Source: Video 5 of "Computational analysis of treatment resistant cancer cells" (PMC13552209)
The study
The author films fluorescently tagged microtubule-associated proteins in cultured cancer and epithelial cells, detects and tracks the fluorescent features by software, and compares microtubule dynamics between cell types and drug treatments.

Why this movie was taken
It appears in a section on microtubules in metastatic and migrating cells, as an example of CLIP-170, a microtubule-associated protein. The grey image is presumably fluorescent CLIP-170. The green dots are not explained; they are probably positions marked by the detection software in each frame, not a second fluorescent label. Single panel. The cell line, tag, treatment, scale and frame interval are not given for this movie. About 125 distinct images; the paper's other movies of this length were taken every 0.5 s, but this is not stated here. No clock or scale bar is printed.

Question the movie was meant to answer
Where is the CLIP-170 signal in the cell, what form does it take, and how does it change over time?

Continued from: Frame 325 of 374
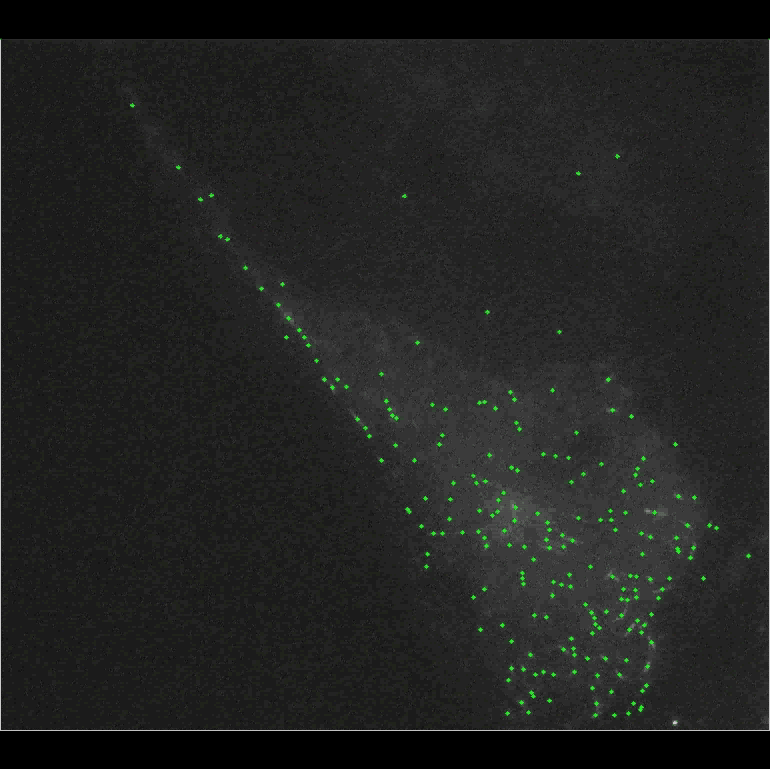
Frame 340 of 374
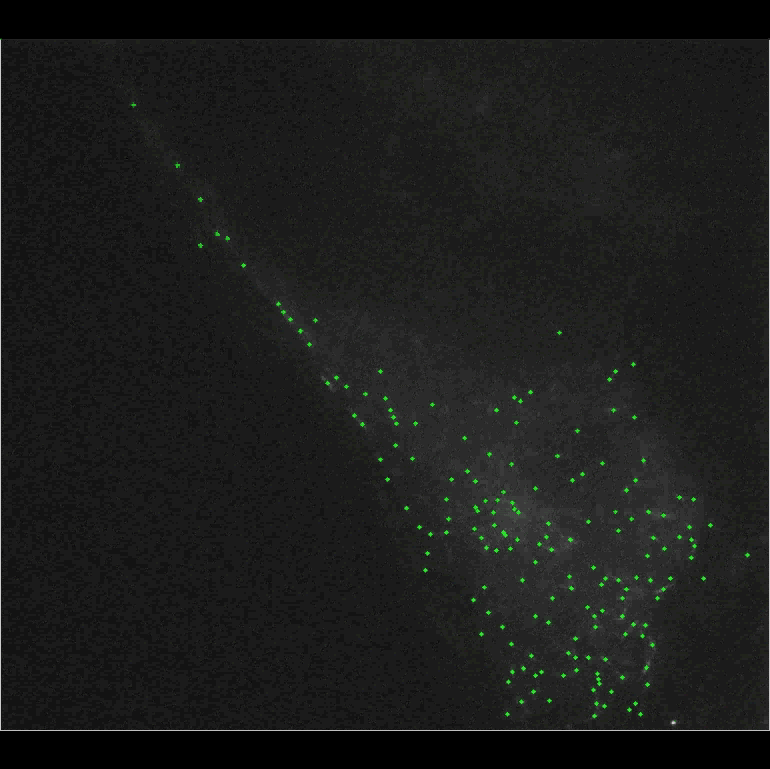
A microtubule end keeps advancing toward the broad margin over this interval, probably about 2.5 s. The outer end of its CLIP-170 streak moves slightly outward, while its rear hardly moves, so the streak lengthens as growth with lingering CLIP-170 would predict. Just inward of the concave lower edge, the oblique strand also extends a little farther from the curved path into the cell, while the curved path keeps its position. Both shifts are small, and crowded microtubules make the second less certain. Other short oblique segments nearby are clearest past the midpoint and show no clear direction, so paused ends or lattice-bound CLIP-170 remain the better reading for those.

In the last image the margin streak and oblique segments become faint, while the hub, diffuse pool and even the background outside the cell dim too. That shared drop points mainly to illumination or image scaling, so it should not be read as coordinated unbinding or microtubule shrinkage. Detections change little despite it. The curved path remains faintly visible, and the cell edge does not clearly advance.

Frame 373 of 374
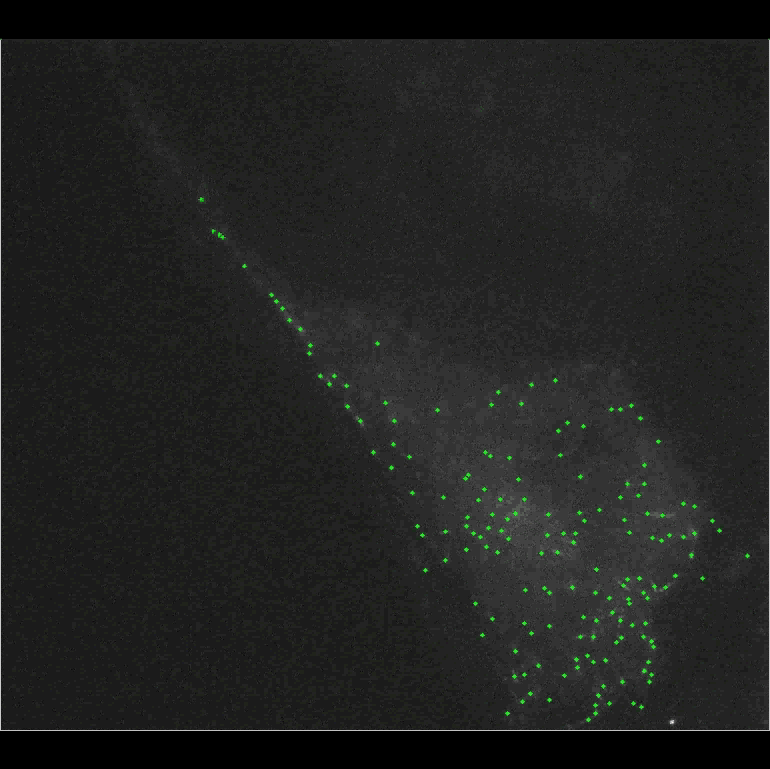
CLIP-170 is again clear on the streak pointing toward the broad margin, within a second or so. The hub and diffuse pool brighten too, so the previous dimming was a brief change in illumination or image scaling, not unbinding. Over what is probably about 5 s, the streak is strongest near the midpoint and then weakens, while it shifts slightly farther toward the margin. Slow plus-end growth is therefore the better reading. Short oblique segments just above the concavity show no clear direction, so those may be paused ends or lattice-bound CLIP-170.

The streak at the base of the process fades and sharpens again as it edges toward the process. A curved segment at the cell's lowest visible part lengthens along the lower edge, another end apparently guided by the cell boundary. Detections around the hub fall and return while its signal persists.

By the end, streaks that changed position have moved mostly away from the hub, out to the margin, along the edges or toward the process, although no single comet has covered the whole way from hub to margin and the cell edge has not clearly advanced. The movie therefore shows polarity, slow outward microtubule growth and changing CLIP-170 binding, not migration; without a scale, the growth rate stays relative.

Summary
CLIP-170 normally rides the growing plus ends of microtubules, so its comets usually report growth. In this strongly polarized cell, it forms a diffuse pool, a bright hub that is probably centrosomal, and short streaks arranged roughly radially around it, clearest near the broad margin, lower cell body and base of the process. Times assume the paper's usual 0.5 s step, giving about 62 s in total.

Many streaks creep away from the hub throughout. Of those followed longest, nearly half moved outward, very few inward, and the rest stayed nearly still. Up to about 28 s (frame 169), streaks advanced to the broad margin, and one turned and extended along it before fading; a fork formed at the concave lower edge. At about 28–43 s (frames 169–262) the fork faded, its brightest strand shifted along the concave edge, and a deeper streak appeared, stayed nearly in place and was lost. Afterwards (frames 262–373) a curved path held its position there, an oblique strand lengthened from it into the cell, and a new margin-directed streak extended outward. A streak at the base of the process moved toward the process from about frame 97 on. Brief dimming near frame 340 was shared with the background, so it was not unbinding. The cell edge never clearly advanced.

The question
The movie answers most of it. Location and form are clear: a diffuse pool, a persistent hub, and short straight, bent or curved streaks (frames 1, 121, 316, 373). Change over time has two parts: slow outward movement (frames 25–373) and local brightening and fading at sites that hardly move (frames 169–262 for the deep streak, 262–340 for the curved path). Growth direction is therefore mainly from hub to periphery. Moving streaks advance at a pace that would cover about a quarter to a third of the hub-to-margin distance in the whole movie, which is why none was followed all the way. An absolute speed needs the missing scale and frame interval. Whether the still streaks are paused ends or lattice-bound CLIP-170 remains open. The dots do not settle this: their number changed abruptly without matching streaks, and some lay outside the cell.

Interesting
1. Microtubule ends seem to be steered by the cell edge. One curled along the broad margin (frames 97–157), one strand's brightest part shifted along the concave edge (about frames 157–256), and one strand lengthened from that edge back into the cell (frames 265–337). The movements are fairly certain; bending of single microtubules is less so, because strands cross there. Imaging tubulin and EB1 with CLIP-170 in three dimensions would separate these.

2. Streaks are long for their speed. A moving streak takes roughly 30–45 images, or 15–23 s at 0.5 s per image, to travel its own length, whereas EB3 decorates growing ends for about 2 s in HT-1080 cells (PMC8606533). Growth may be slow with CLIP-170 lingering on the lattice, perhaps from high expression, or the real frame interval may be shorter. Confidence is high for the slow relative movement and low for cause. The true frame rate, endogenous tagging and photobleaching of single streaks would test it.

3. Microtubules probably still grow into the process: one streak at its base advances toward it for most of the movie, while strands at the narrow neck stay labelled in place. Growing and longer-lived microtubules may together support the process. Confidence is good for the movement and low for stability. Acetylated-tubulin staining and low-dose nocodazole could test stability, and longer filming could show whether the process is a trailing tail.

